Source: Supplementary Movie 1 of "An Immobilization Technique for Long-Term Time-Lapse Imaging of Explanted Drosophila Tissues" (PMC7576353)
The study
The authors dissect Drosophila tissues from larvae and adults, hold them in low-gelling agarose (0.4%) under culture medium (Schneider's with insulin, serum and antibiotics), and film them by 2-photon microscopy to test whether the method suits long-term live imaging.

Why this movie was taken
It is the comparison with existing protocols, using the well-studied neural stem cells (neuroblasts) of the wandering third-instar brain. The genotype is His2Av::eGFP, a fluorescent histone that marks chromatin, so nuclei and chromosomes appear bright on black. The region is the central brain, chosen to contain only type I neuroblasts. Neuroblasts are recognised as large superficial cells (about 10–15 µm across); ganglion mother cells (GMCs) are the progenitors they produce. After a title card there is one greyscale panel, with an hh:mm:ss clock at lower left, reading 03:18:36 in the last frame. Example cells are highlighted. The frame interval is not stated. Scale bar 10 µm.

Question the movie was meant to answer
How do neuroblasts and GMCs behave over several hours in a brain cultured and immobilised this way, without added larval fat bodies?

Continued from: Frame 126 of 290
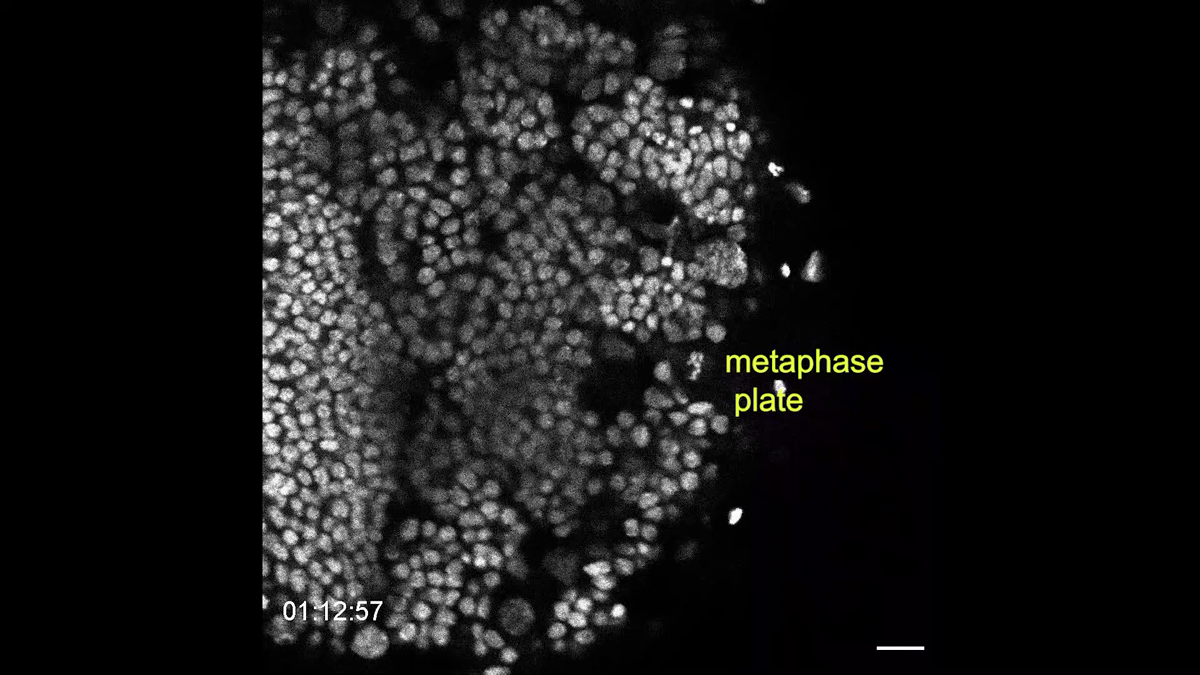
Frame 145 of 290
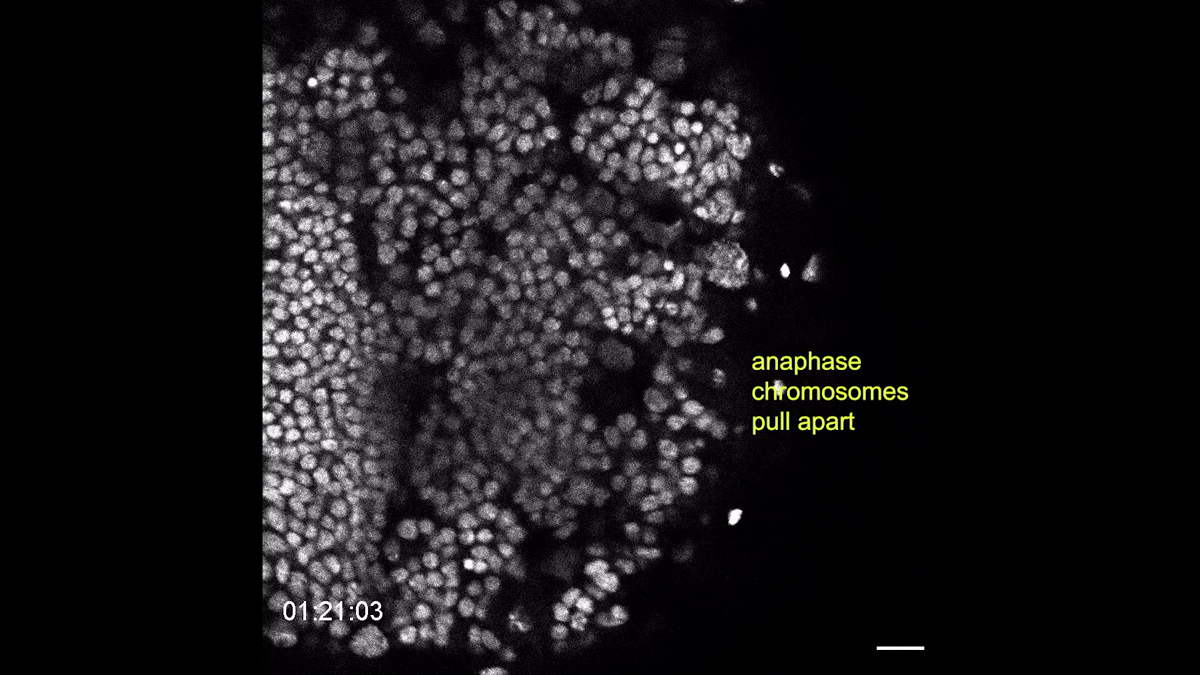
The authors' neuroblast completes alignment and enters anaphase between 1 h 19 and 1 h 21 min, about eight minutes after its ragged plate appeared. The plate first becomes brighter and more compact, as expected when the last kinetochores attach and the spindle checkpoint is satisfied; cohesin cleavage would then release the sister chromatids. At 1 h 21 min the bar is gone and two chromatin bodies lie nearly 8 µm apart on either side of its former place, one toward the brain surface and one toward the inner small cells. The outer set looks slightly larger, but a single optical section cannot prove that the division is unequal.

Near the lower edge, the neuroblast that divided at about 10 minutes enters mitosis again: its 7 µm nucleus turns mottled and dim by 1 h 17 min, then collapses into a small, irregular clump, probably prometaphase or metaphase. A return to mitosis after some 68 minutes fits the 1.3 h cycle measured for cultured type I neuroblasts (PMC3832664).

Near the upper margin, the second small cell's bar has become two similar bodies about 5 µm apart by 1 h 15 min, again a probable GMC. The renewed neuroblast's broad nucleus is visible again beside the gap, supporting drift as the cause of its earlier fading.

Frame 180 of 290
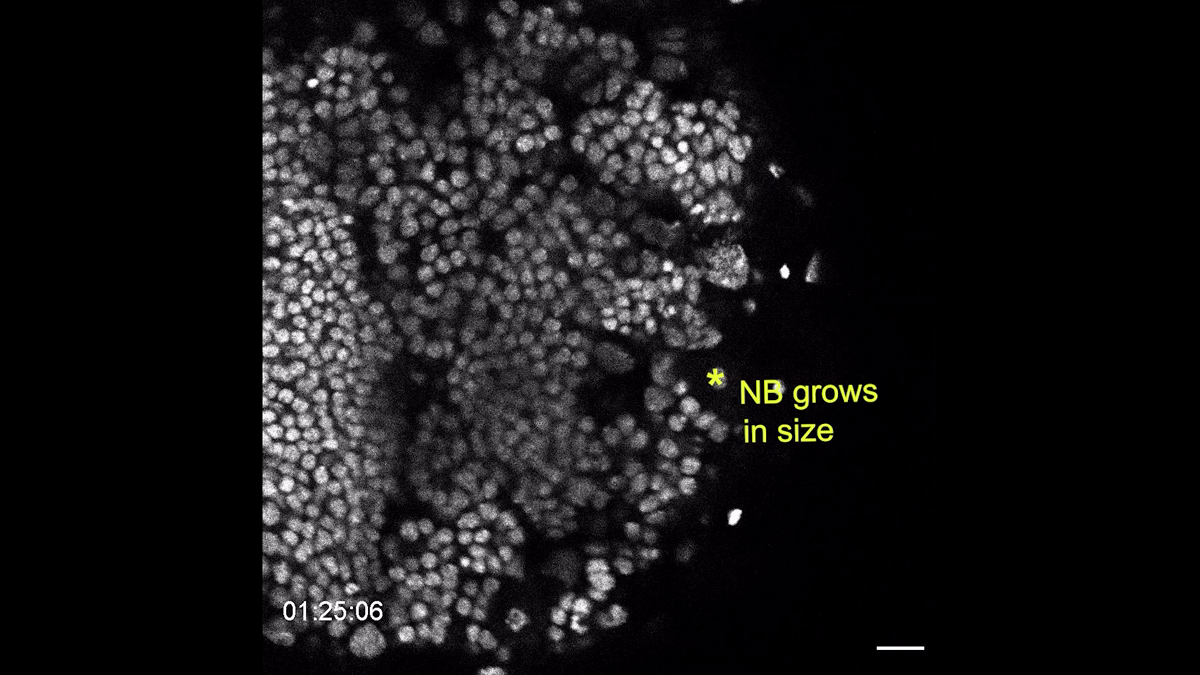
The authors' neuroblast at the lobe margin is leaving mitosis. The clock holds at 1 h 21 min through most of this interval, so only four minutes of biology pass. The chromatin set nearer the brain surface stays in the large cell's dark cytoplasm, probably the neuroblast's own, and begins to re-form a nucleus; the asterisk partly covers it, so the growth in the caption cannot yet be measured. The inner set, presumably the GMC's, dims and merges with the small nuclei on that side and cannot be followed. A small bright nucleus nearby was already present during anaphase, so it is not the new daughter.

Near the lower edge, the other neuroblast's irregular clump becomes a small ring: either a nucleus re-forming after mitosis or chromosomes still on the spindle, seen end-on. A shift in position followed by swelling would mark its exit.

The renewed neuroblast beside the gap remains in interphase, its nucleus now elongated.

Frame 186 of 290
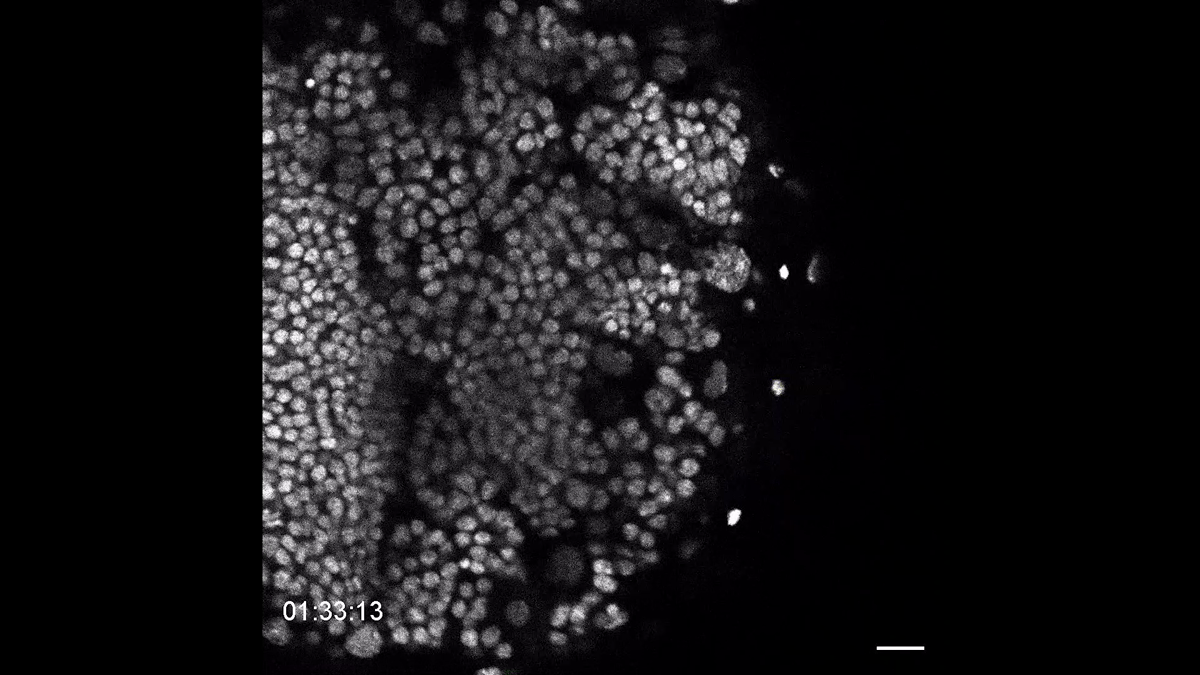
The neuroblast at the lobe margin rebuilds an interphase nucleus, completing a mitosis that began about 25 minutes earlier. Its chromatin was a small, dim body at 1 h 25 min. By 1 h 31–33 min, with the label gone, it is a smooth, elongated nucleus about 4–5 by 8 µm. Chromosome decondensation and import through new nuclear pores probably drive the swelling, as in the neuroblast beside the gap. The histone reports growth of the nucleus, so the caption's growth of the whole cell is not directly shown. The elongation may reflect crowding or an oblique section. Its GMC still cannot be identified: several small nuclei lie on its inner side, and they shift between frames.

Near the lower edge, the other neuroblast's chromatin ring is replaced at 1 h 27 min by a compact body about 2 µm across, displaced by nearly 4 µm, which swells to a smooth, round nucleus of nearly 5 µm by 1 h 33 min. The ring was therefore probably the metaphase chromosomes seen end-on, and anaphase fell between 1 h 25 and 1 h 27 min. That is about 77 minutes after this cell's previous anaphase, matching the 1.3 h cycle of cultured type I neuroblasts (PMC3832664), so at least this stem cell keeps a normal tempo without fat bodies.

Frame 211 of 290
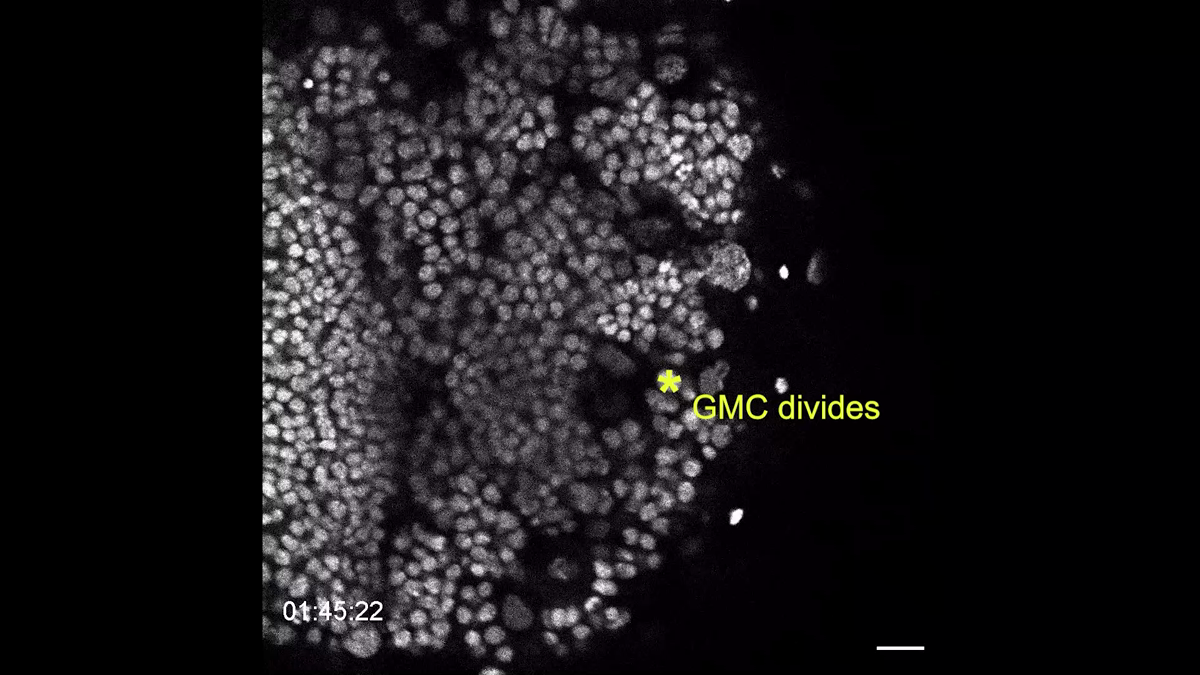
The authors' GMC is probably late in G2: beside the lobe-margin neuroblast, the captioned cell keeps a bright, smooth nucleus of about 5 µm through 1 h 41 min, with no plate or separating chromatids. The label covers it at 1 h 45 min, where the clock then holds, so its division is announced but not yet shown.

A second neuroblast near the lower edge enters mitosis. Its broad, 8 µm nucleus is intact at 1 h 37 min; by 1 h 41 min it has collapsed, and by 1 h 45 min a small, partial ring of chromatin sits in dark cytoplasm. Only four to eight minutes have passed, so these are probably chromosomes gathering around a spindle in prometaphase rather than a daughter nucleus.

Its neighbour, the neuroblast that recently divided, continues enlarging its nucleus from about 5 to 6–7 µm. The lobe-margin neuroblast's nucleus instead becomes notched and lobed, perhaps pushed by an aster or neighbouring cells, showing no condensation that would signal another mitosis.

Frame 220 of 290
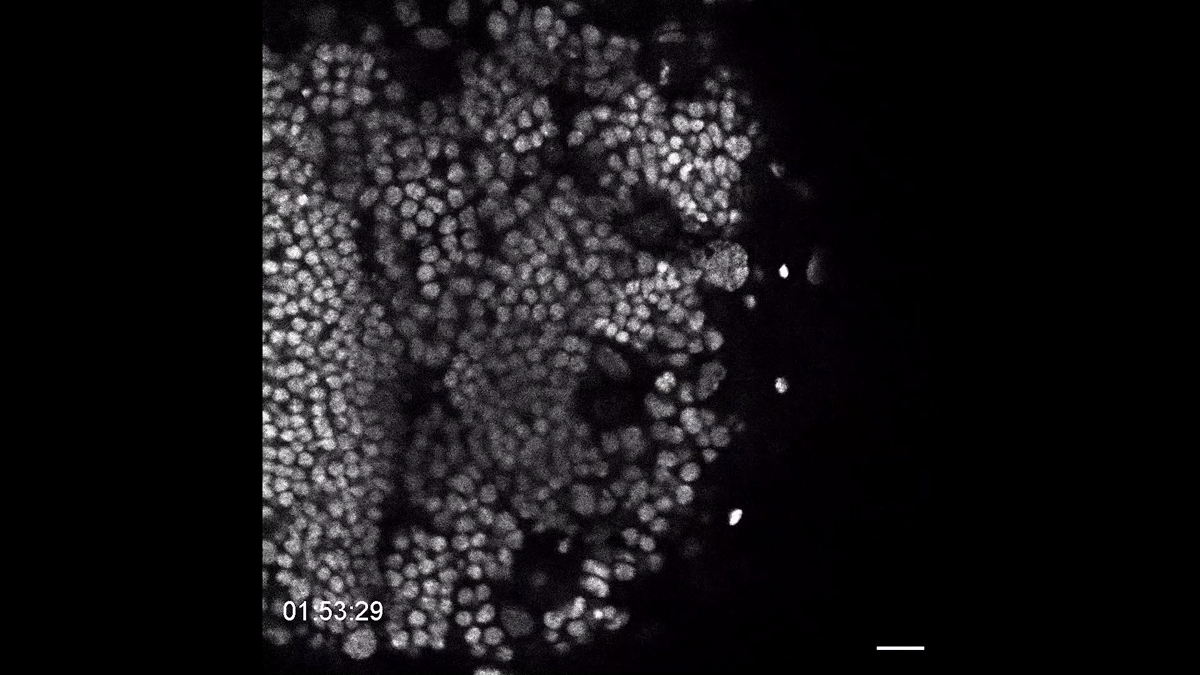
The authors' GMC probably passes from G2 into prophase. Its 5–6 µm nucleus, visible again once the label clears, stays bright and fairly even until about 1 h 51 min, then breaks into bright clumps by 1 h 53 min as condensin compacts the chromosomes. No plate has formed, so the announced division is still ahead.

Near the lower edge, the neuroblast in prometaphase completes chromosome segregation. Its ring is still compact at 1 h 47 min; at 1 h 49 min two dim sets lie about 8.5 µm apart, centred on the place the ring occupied. The set deeper in the dark cytoplasm is the larger and brighter, and remains at 1 h 53 min as a round body, probably the neuroblast's; the other, probably the GMC's, is soon lost. The pair hints at an unequal division, but one optical section could produce the same difference. A small, bright chromatin body at the cell's edge lies off this axis and was already present, so it belongs to another cell.

Near the upper margin, another cell's mottled 6–7 µm nucleus shrinks into clumps, then a short bar: prophase to probable metaphase within eight minutes. The large speckled nucleus at the lobe margin still does not align, as expected for glia.

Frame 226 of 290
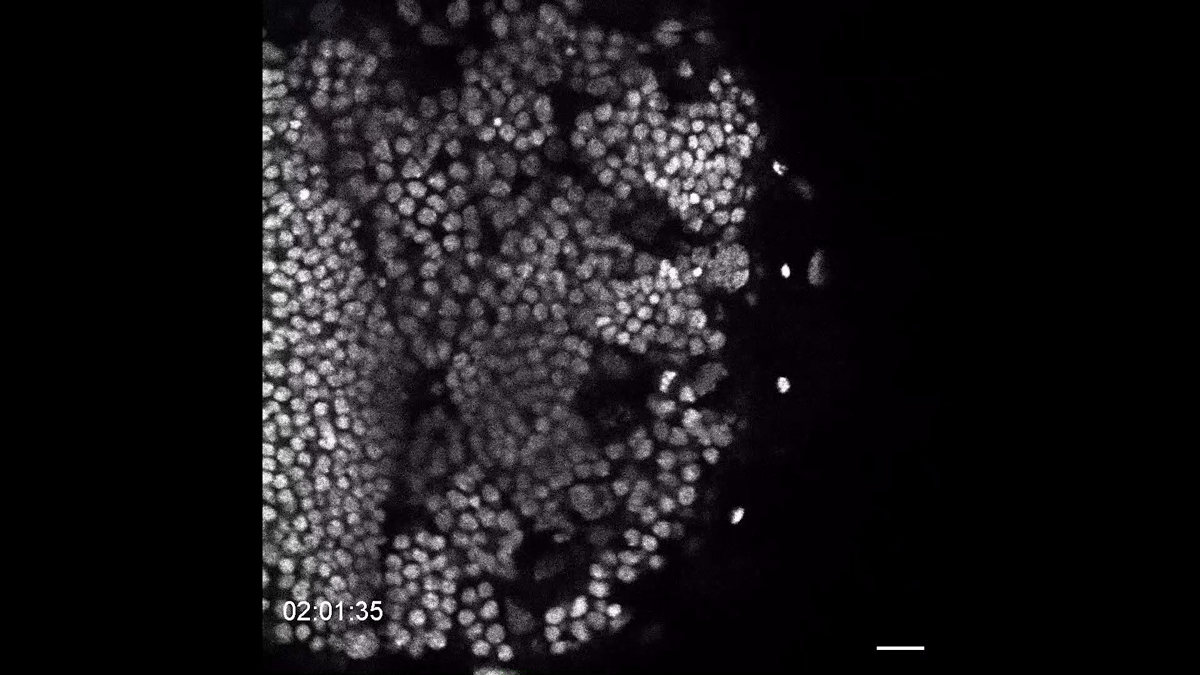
The authors' GMC moves on from prophase toward chromosome alignment. Its clumps still form a ring at 1 h 55 min, become a two-lobed bar by 1 h 57 min, and by 2 h 01 min form a ragged, tilted bar roughly 4–5 µm long. Kinetochores are probably capturing spindle microtubules, but no sister sets have separated.

In the large gap inward of this GMC, a second neuroblast begins mitosis. Its faint nucleus, about 7 µm across and on the far side of the gap from the renewed neuroblast's, is even until 1 h 59 min and breaks into speckles by 2 h 01 min, as expected for condensing chromosomes. The renewed neuroblast's own nucleus stays in interphase.

Near the lower edge, the dim chromatin body left by the last division becomes round, then a broader, faint nucleus in the same dark cytoplasm, which supports its identity as the renewed neuroblast's own set. Its GMC sister is not seen again.

Near the upper margin, the other cell's bar splits at 1 h 57 min into two bodies about 3 µm apart, probably early anaphase; by 2 h only one compact set is clear.

Several very compact bright nuclei, about 2 µm across, appear among the progeny by 2 h and may be dying cells. They appear almost together as neighbouring nuclei change, so drift into section is likelier than sudden death.

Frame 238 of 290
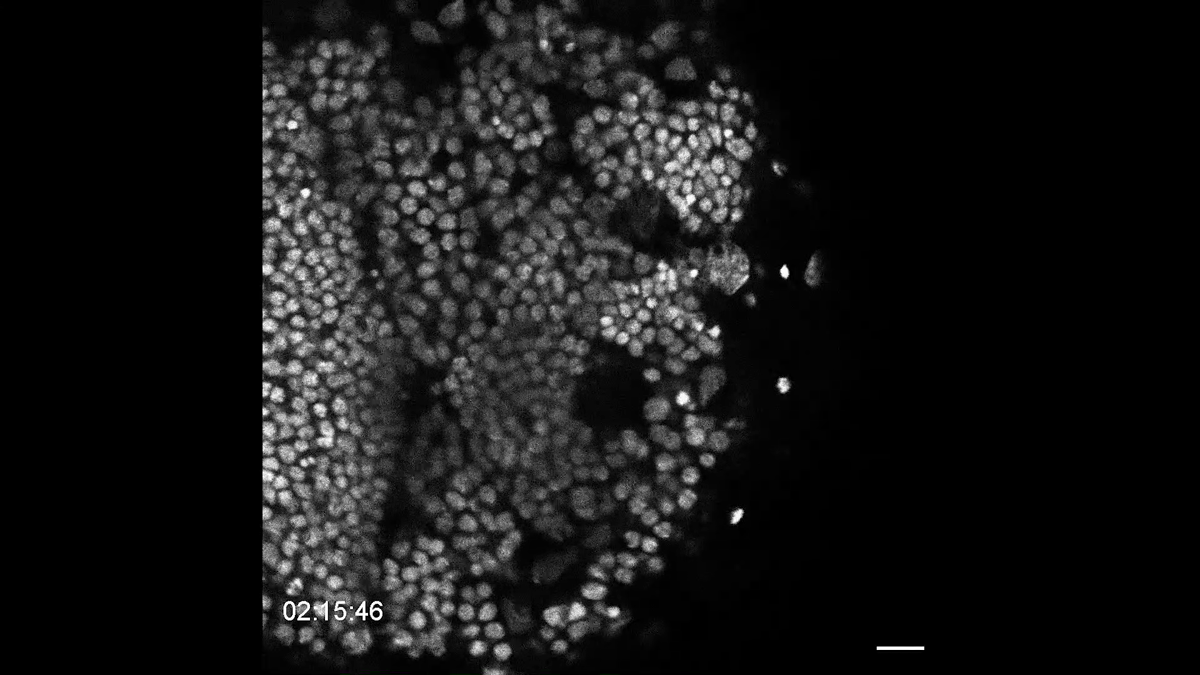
The authors' GMC segregates its chromosomes in clear view. Its plate holds through 2 h 05 min, then by 2 h 07 min two compact chromatin bodies lie 4–5 µm apart across its former axis, so anaphase begins within a two-minute window. Cohesin cleavage probably lets the sisters part as the spindle elongates, and they are 8–9 µm apart by 2 h 13 min. Their similar initial size fits a symmetric GMC division. The inner daughter then dims and rounds into a nucleus of about 3 µm, as expected when chromosomes decondense, while the outer one stays compact and bright beside an already bright neighbour. Neuronal or glial fate cannot be read from chromatin.

In the large neuroblast gap inward of this GMC, the neuroblast that had begun to condense aligns its chromosomes: a short bar is clearest at 2 h 03–05 min, shrinks to a small, off-centre body by 2 h 07 min and is gone by 2 h 09 min, leaving a rounded, dark cell-sized space. This sequence fits a mitosis with anaphase at about 2 h 07 min, although neither daughter set is resolved. The renewed neuroblast sharing the gap fades without condensing, so for that cell drift is likelier. Near the lower edge, a neuroblast keeps a broad interphase nucleus.

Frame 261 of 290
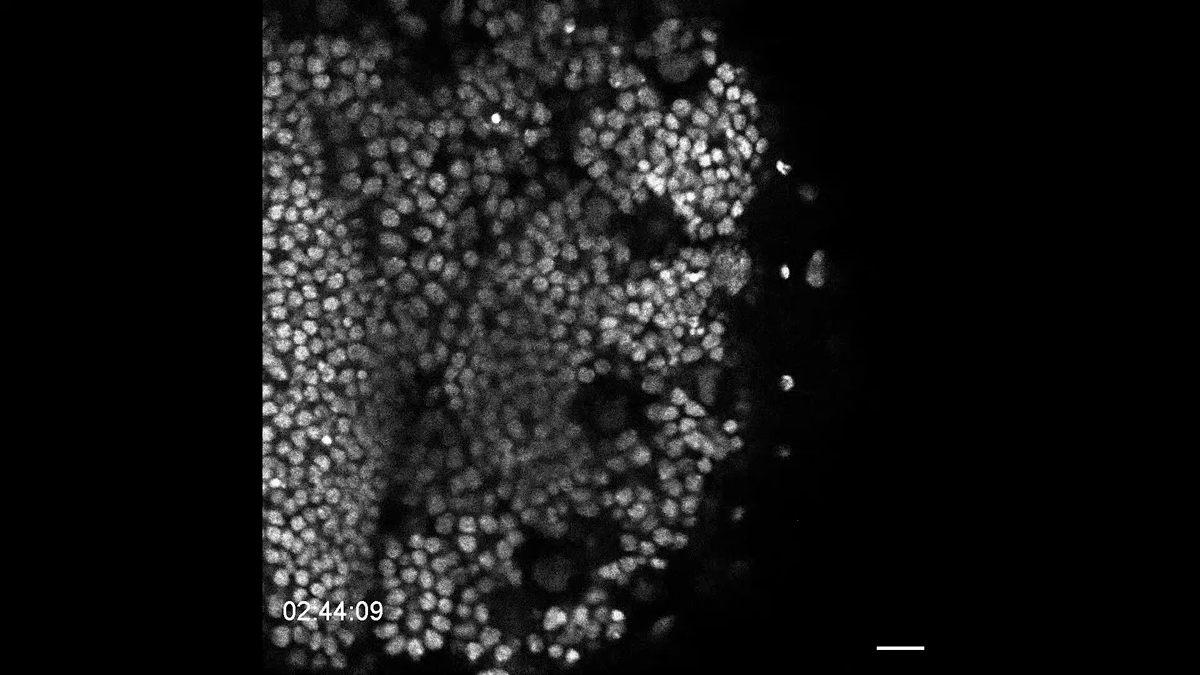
The central-brain neuroblasts keep cycling: over these 28 minutes one rebuilds its nucleus and two others enter mitosis. In the large gap inward of the authors' GMC, the cell that emptied after its plate at 2 h 05 min regains a faint nucleus by 2 h 22 min, which broadens to 6–7 µm by 2 h 44 min, as expected after exit from mitosis. Near the lower edge, the neuroblast that divided at 10 minutes and at 1 h 26 min turns mottled at 2 h 38 min, forms clumps at 2 h 40 min and is lost from section by 2 h 44 min, entering its third mitosis on a similar schedule. A third cell there, with a nucleus of about 6 µm, condenses by 2 h 32 min and shows a curved plate at 2 h 36–40 min, gone by 2 h 44 min. Between them another neuroblast keeps a round 8 µm interphase nucleus.

Both daughters of the authors' GMC reach nearly 4 µm by about 2 h 26 min, fitting a symmetric division, although the outer one remains brighter.

In the progeny cluster beside the speckled glial nucleus, a compact bright nucleus gains small fragments from about 2 h 26 min, still scattered at 2 h 44 min. It never forms a plate or paired nuclei, so apoptosis, with caspase-driven chromatin breakup, is likelier than division. Such deaths look isolated and may be developmental.

